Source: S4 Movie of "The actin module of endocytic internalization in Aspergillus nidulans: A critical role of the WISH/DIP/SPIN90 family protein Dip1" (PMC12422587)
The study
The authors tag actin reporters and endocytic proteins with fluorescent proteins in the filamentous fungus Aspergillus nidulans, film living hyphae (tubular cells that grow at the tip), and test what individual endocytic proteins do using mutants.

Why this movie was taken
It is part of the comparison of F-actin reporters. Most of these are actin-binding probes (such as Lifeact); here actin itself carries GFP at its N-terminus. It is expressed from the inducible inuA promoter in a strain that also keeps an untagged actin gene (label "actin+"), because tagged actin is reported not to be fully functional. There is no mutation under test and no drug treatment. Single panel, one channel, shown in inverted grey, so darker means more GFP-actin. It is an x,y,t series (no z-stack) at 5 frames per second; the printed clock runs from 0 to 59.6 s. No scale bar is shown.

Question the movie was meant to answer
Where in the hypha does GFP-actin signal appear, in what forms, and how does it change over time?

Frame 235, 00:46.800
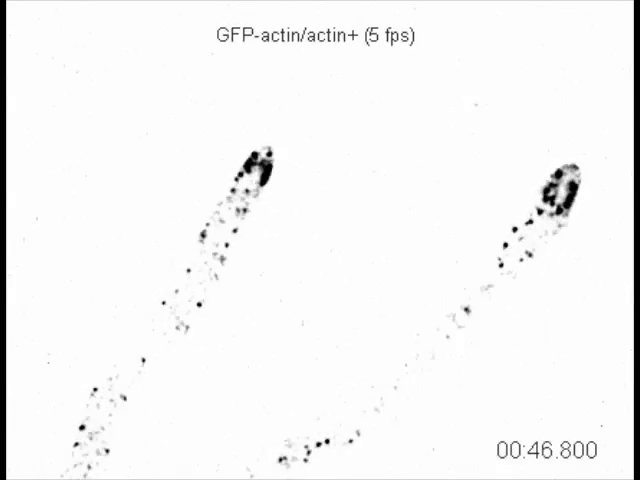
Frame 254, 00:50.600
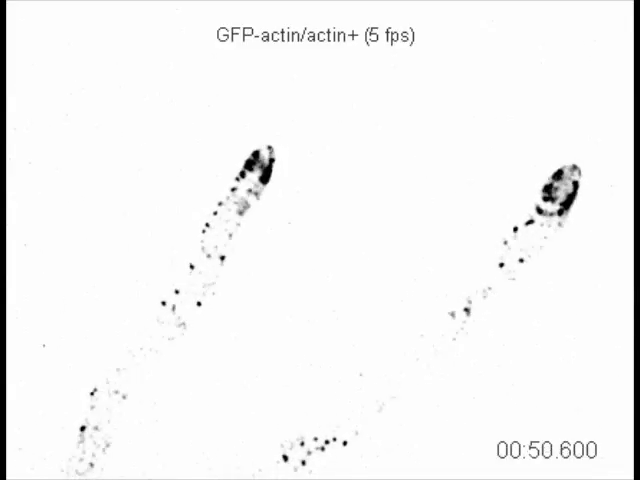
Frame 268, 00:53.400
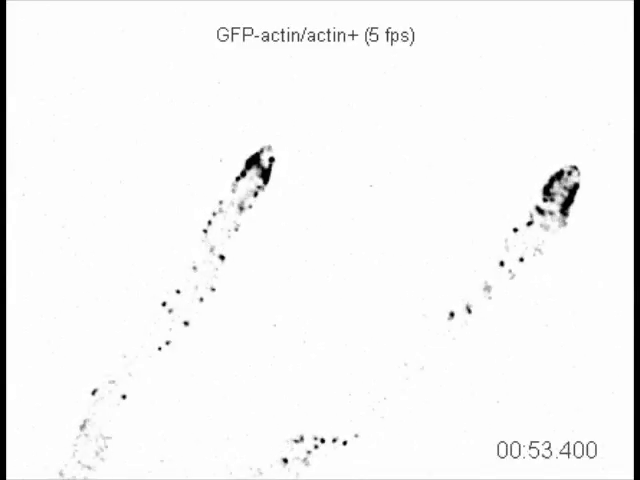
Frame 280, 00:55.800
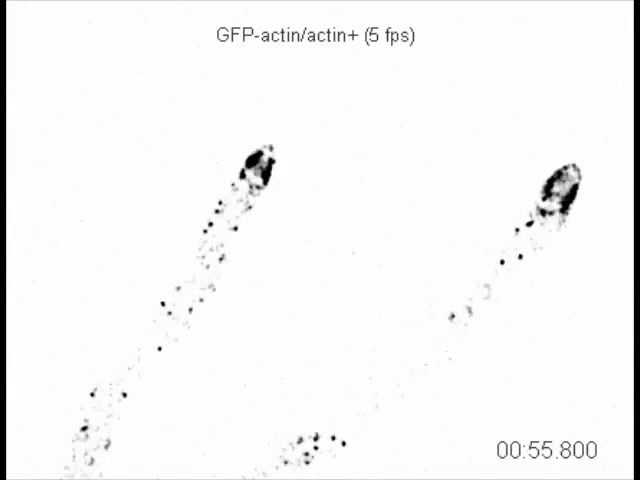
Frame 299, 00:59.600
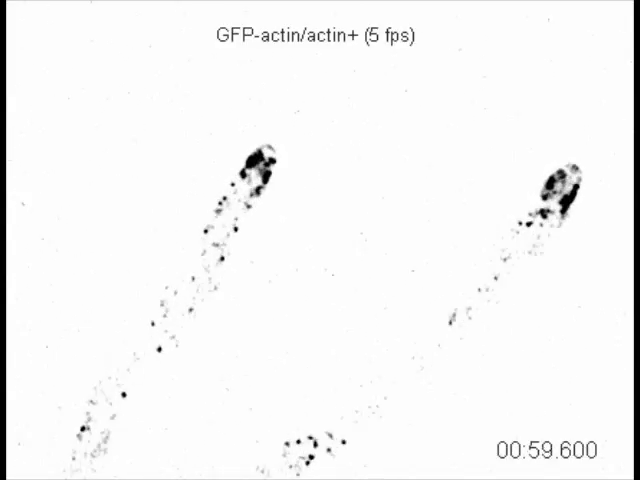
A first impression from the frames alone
A shoulder patch stays put while the collar catches up with it, suggesting that the collar advances by new patches at its front. Seen: from about 52.4 s a punctum stands ahead of the collar. Its position hardly changes to 59.6 s while the apex creeps on, and from about 55-56 s the collar band lies against it. An earlier shoulder punctum (about 45-49 s) was smeared backward along the flank by about 50-51 s. Established: the A. nidulans collar keeps its distance from the growing tip. Inference: the collar is a treadmilling zone, with assembly at the front and loss at the rear, rather than a structure that slides. A second punctum about 7 s after the first would be one discrete step of that process, though one or two events cannot establish a step size.

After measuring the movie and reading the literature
Fixed patch seen; front-fed collar not shown
One actin spot near a growing fungal tip stays fixed while the tip moves on, but the actin collar touches it only briefly, and new patches appear at many positions along the collar rather than clearly at its front.

Fungal hyphae take membrane back in a band behind the tip, the endocytic collar, made of actin patches. The first reader saw one patch stay put while the collar closed on it, and proposed that the collar treadmills: patches added at the front, lost at the rear.

The direct test, photobleaching, cannot be done here. What follows rests on one event and on tracking in four hyphae from three movies.

The fixed patch is real (one patch). From 51 to 59.4 s it stays at 20.3-19.8 px while the apex advances about 0.14 px/s with drift below 0.5 px. The story around it needs correction. It begins at about 48 s and lasts at least 11.5 s, near the published 12.9 s for GFP-actin. It arises behind the earlier punctum, which was 4-5 px nearer the apex, so the single succession seen was not forward. The gap behind it opened because collar signal faded; contact at about 56-58 s was brief, depended on threshold, and ended by 59 s.

Are collar patches fixed in general? Partly shown. Median velocity excludes tip speed in 2 of 4 hyphae (S4 right, S22). In S5 and in the left hypha itself it does not; the left hypha gives 0.122 against a tip speed of 0.143 px/s, and its complete tracks ended slightly nearer the apex, against my reading. Dense, clipped signal may explain this, but that was not shown; the tracker was validated only on sparse synthetic spots.

Are births at the front? They occurred at several collar positions in 4 of 4 hyphae, with no front excess over deaths in either S4 hypha. S5 has a modest excess 20-40 px behind the apex (23 births, 16 deaths), untested statistically. By inference, a 13 s patch falls back only 2 px in a collar 28 px long, so front births alone could not fill the rear, provided patches inside the collar live as long as those measured outside it.

The paper already shows the main point: Fig 3A has a tilted collar band with near-vertical, short patch traces, and the text describes a static phase followed by movement and loss. It does not analyse birth positions. The Neurospora coronin collar also keeps a constant distance from the tip.

Best reading, about 75%: ordinary patch turnover in a zone that follows the tip. What places the zone is untested. Strict front-only treadmilling is unlikely; a small front excess is open. Interest is low.

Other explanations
(a) Strict treadmill, births at front only, loss at rear, about 10%. For: the envelope moves (front 0.17, rear 0.22, apex 0.14 px/s) and P2 is fixed; in S5, 20-40 px behind the apex had 23 births and 16 deaths, and 80-90 px 6 and 10. S22 20-30 px had 12 births and 9 deaths. Against: births at several positions in 4 of 4 hyphae; S4 left and right show no front excess (20-50 px: 15 births, 17 deaths; 20 and 20); P2 arose behind P1. The loose version, fixed patches with new ones needed ahead as the tip grows, is part of the preferred reading.
(b) Collar patches carried with the tip, about 10%: refuted for P2, disfavoured in S4 right and S22, but NOT excluded in S4 left or S5, nor in the saturated core.
(c) P1 moved back to become P2: overlap in time argues against; about 15% for some transfer.
(d) Focus, z-entry or clipped greys: P2 itself about 5%; the brief bridging about 25%, because this is one plane and the result depends on threshold. Tip signal shows no net bleaching.

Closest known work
Nearest: PMC12422587 (source, opened), Fig 3A and text: same fixed, short-lived patches and a collar following the tip; differs in having no birth positions within the collar. PMC3365027 (opened, passages): Neurospora coronin collar keeps a constant distance from the tip; individual patches not followed against the substrate in passages read. PMC12387980 (opened, passages): collar distance correlates with growth rate; exocytosis proposed to displace patches; maintenance called poorly understood. PMC3697460 (opened, passages): Candida model takes patch distribution as input. PMC7889276 (opened, passages): review, collar as a zone. What is left as new: only a small, undecided count of birth positions.

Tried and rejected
First crops missed the dome. First tracking run ran out of memory, rerun on crops. Tracker control: spots moving with the tip gave 0.381 px/s (true 0.38), fixed ones 0.000; these were sparse and without motile phases, so they do not validate tracking in a dense collar. Tracked complete lives in the collar were 7.5 s (S5), 12.9 (S22), 9.8 (S4 left), 10.0 (S4 right), shorter than or equal to the published value, so some tracks are broken. S12 rejected for saturation and a bright cable. Eight literature searches gave no title or opening reporting front-biased patch births; open papers only.

